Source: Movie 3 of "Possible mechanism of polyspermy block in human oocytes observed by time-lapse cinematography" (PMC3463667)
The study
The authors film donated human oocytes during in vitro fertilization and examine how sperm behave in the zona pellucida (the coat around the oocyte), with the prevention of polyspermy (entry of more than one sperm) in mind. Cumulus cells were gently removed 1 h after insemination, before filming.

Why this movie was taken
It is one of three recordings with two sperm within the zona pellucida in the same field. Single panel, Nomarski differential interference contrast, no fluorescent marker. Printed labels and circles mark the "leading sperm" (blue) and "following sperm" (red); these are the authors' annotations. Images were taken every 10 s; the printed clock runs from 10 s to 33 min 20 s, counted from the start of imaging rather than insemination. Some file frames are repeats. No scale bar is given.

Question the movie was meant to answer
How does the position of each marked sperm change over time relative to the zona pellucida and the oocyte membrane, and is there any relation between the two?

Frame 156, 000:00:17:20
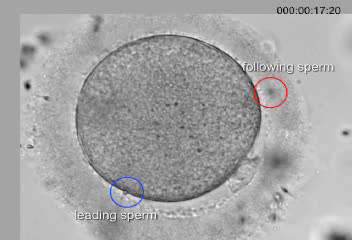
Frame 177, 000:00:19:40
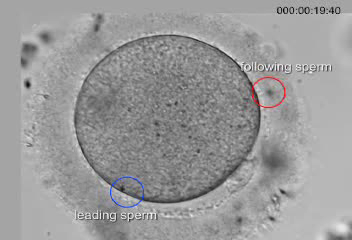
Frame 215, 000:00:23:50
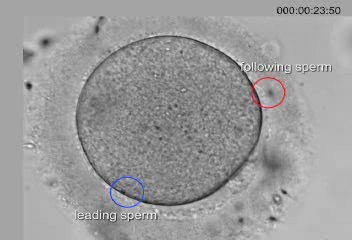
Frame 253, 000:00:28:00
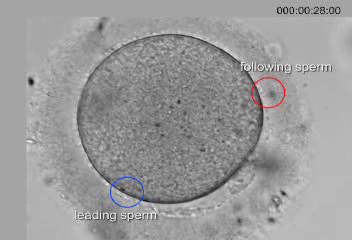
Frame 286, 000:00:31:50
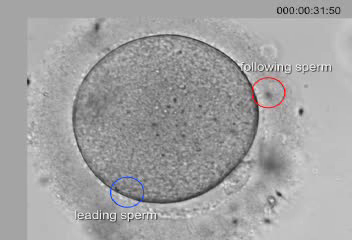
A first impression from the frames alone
The following sperm stops approaching within minutes of the leading sperm reaching the egg. Seen: the following head closes its gap for about 17 min, including while it has a sharp profile at about 15:10-15:50. It then stays within a few per cent of one depth from about 17-20 min to the end. The leading head reaches the oolemma at 17:00. Established: zona hardening through cortical granule release and ZP2 cleavage is usually thought to take minutes to tens of minutes. Inference: a fast human block is possible, such as a change in the zona, zinc release or a diffusible signal that slows the sperm. Loss of motility or a coincidence would look the same. This is one pair, and the onset is uncertain by a few minutes.

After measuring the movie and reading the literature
Second sperm stalls near the first's arrival
In a human egg with two sperm in its coat, the rear sperm nearly stops around the time the front one reaches the egg, as the source paper already reports, but in this movie most of the slowing comes minutes earlier and its exact timing is blurred by focus changes.

A fertilized egg must keep further sperm out. The flagged observation is that, in a human egg with two sperm in its coat, the rear one stops approaching once the front one reaches the egg membrane. That is the source paper's headline: it reports arrest within 10 s in three of three eggs. The finding is not new. What remained was whether the pixels carry it.

Three tests would be needed to read a cause and could not be run: eggs without contact, depth imaging, and flagellar motion. The cause is untested.

Seen in this movie: the leading sperm is off the membrane in frame 152 and on it in 153, near 17:00. The follower's in-plane gap falls from about 23.5 to 13 px, then changes by only -0.09 px/min. All three followers in the paper's movies are nearly still after contact (3 of 3).

The timing is weaker. Here most of the approach ends near 10-11 min; between 10 and 16.8 min the net slope is about zero. Breaks fit at 660 s to the membrane, 750 s allowing for sharpness, and 600-615 s in a frame fixed to coat and egg marks, against contact at 1020 s. All five best fits precede contact, but only one interval excludes it. Defocused frames alone favour a break near contact (bootstrap median 1025 s), which counts against an early arrest. A late 3 px fall coincides with loss of focus and shrinks to about 0.6 px once rotation is corrected.

In Movie 2 every fit is 3-5 min after contact, though the approach accelerates first, which biases such fits late, and true motion after contact is under about 1 px. In Movie 4 the answer depends on the reference: 1660 s to the membrane, 1855-1870 s in the coat frame, contact 1700 s. Thus two eggs lean away from contact in opposite directions and one is compatible with it; none resolves 10 s.

My reading (inference) is slowing over minutes, loosely coincident with contact in these three eggs. A contact-triggered fast block remains possible. Mouse imaging finds loss of coat permeability over about an hour, and hamster granule release takes 7-11 min, while a major review repeats the under-10-s human figure from this paper alone. What is left is caution about that figure: about eight points per sperm, three selected eggs, no control, and a defocused follower in this one.

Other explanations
(1) Contact-triggered fast zona block, as the paper claims. About 25%. For: 3 of 3 followers near-still after contact; authors report beating tails; Movies 2 and 4 cannot exclude a stop within a few minutes of contact. Against: Movie 3's main slowing precedes contact in all five best fits; 3 selected eggs; no control.
(2) Ordinary cortical reaction over minutes as the main cause. About 10%. For: would fit Movie 2's late breaks. Against: cannot explain slowing before contact in Movie 3.
(3) Optical: head tilts or leaves the focal plane and projected depth is wrong, as the whole explanation. About 10%. For: gap depends on sharpness (0.069 px per unit), focus jump at 15:40-16:20. Against: the approach is about 10 px, and the early break persists with a sharpness covariate.
(4) Whole-egg rotation. Explains much of the follower's sideways travel: marks rotate about 6-7 degrees over the movie, though early registration is poor. As cause of arrest: rejected, since the plateau remains in the coat frame.

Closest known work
PMC3463667 (opened): same finding, same movie; nothing of the observation is left as new. It claims 10 s; tracking here cannot resolve that.
PMC9040664, Yanagimachi review (opened at passages): cites this paper for a human zona reaction completed in under 10 s; mouse under 5 min.
PMC12894720, mouse live imaging (opened at passages): slow penetration block, zona permeability lost over about 1 h, and a faster fusion block; same question, other species, many sperm, warns against extrapolation to humans.
PMC7155028, egg-coat review (opened at passages): hamster granule release complete in 7-11 min, about 3 min after the blocks are established; zinc sparks start minutes after penetration; covers the zinc idea.
PMC1712232 (abstract only): sperm cannot penetrate the zona of fertilised human oocytes; no seconds-scale timing.

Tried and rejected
First tracking script returned nothing. Whole-ellipse gap rejected: inliers fell from 180 to about 145 after 19 min and the detector jumped to the membrane. Circle positions rejected as data. A ring 'mark' beside the follower rejected as contaminated by label and circle. Coat-frame registration was poor early in Movie 3 (1-2 usable images per 2-min bin before 6 min, residual about 2 px) and in much of Movie 4 (87 of 170 images kept, residual about 2 px late), so those fits carry less weight. Marks in Movie 3 include the polar body, which may move independently of the coat. Movie 4's oolemma fit is noisy. Outer-zona distance, the paper's own measure, was not tracked because that border is faint.

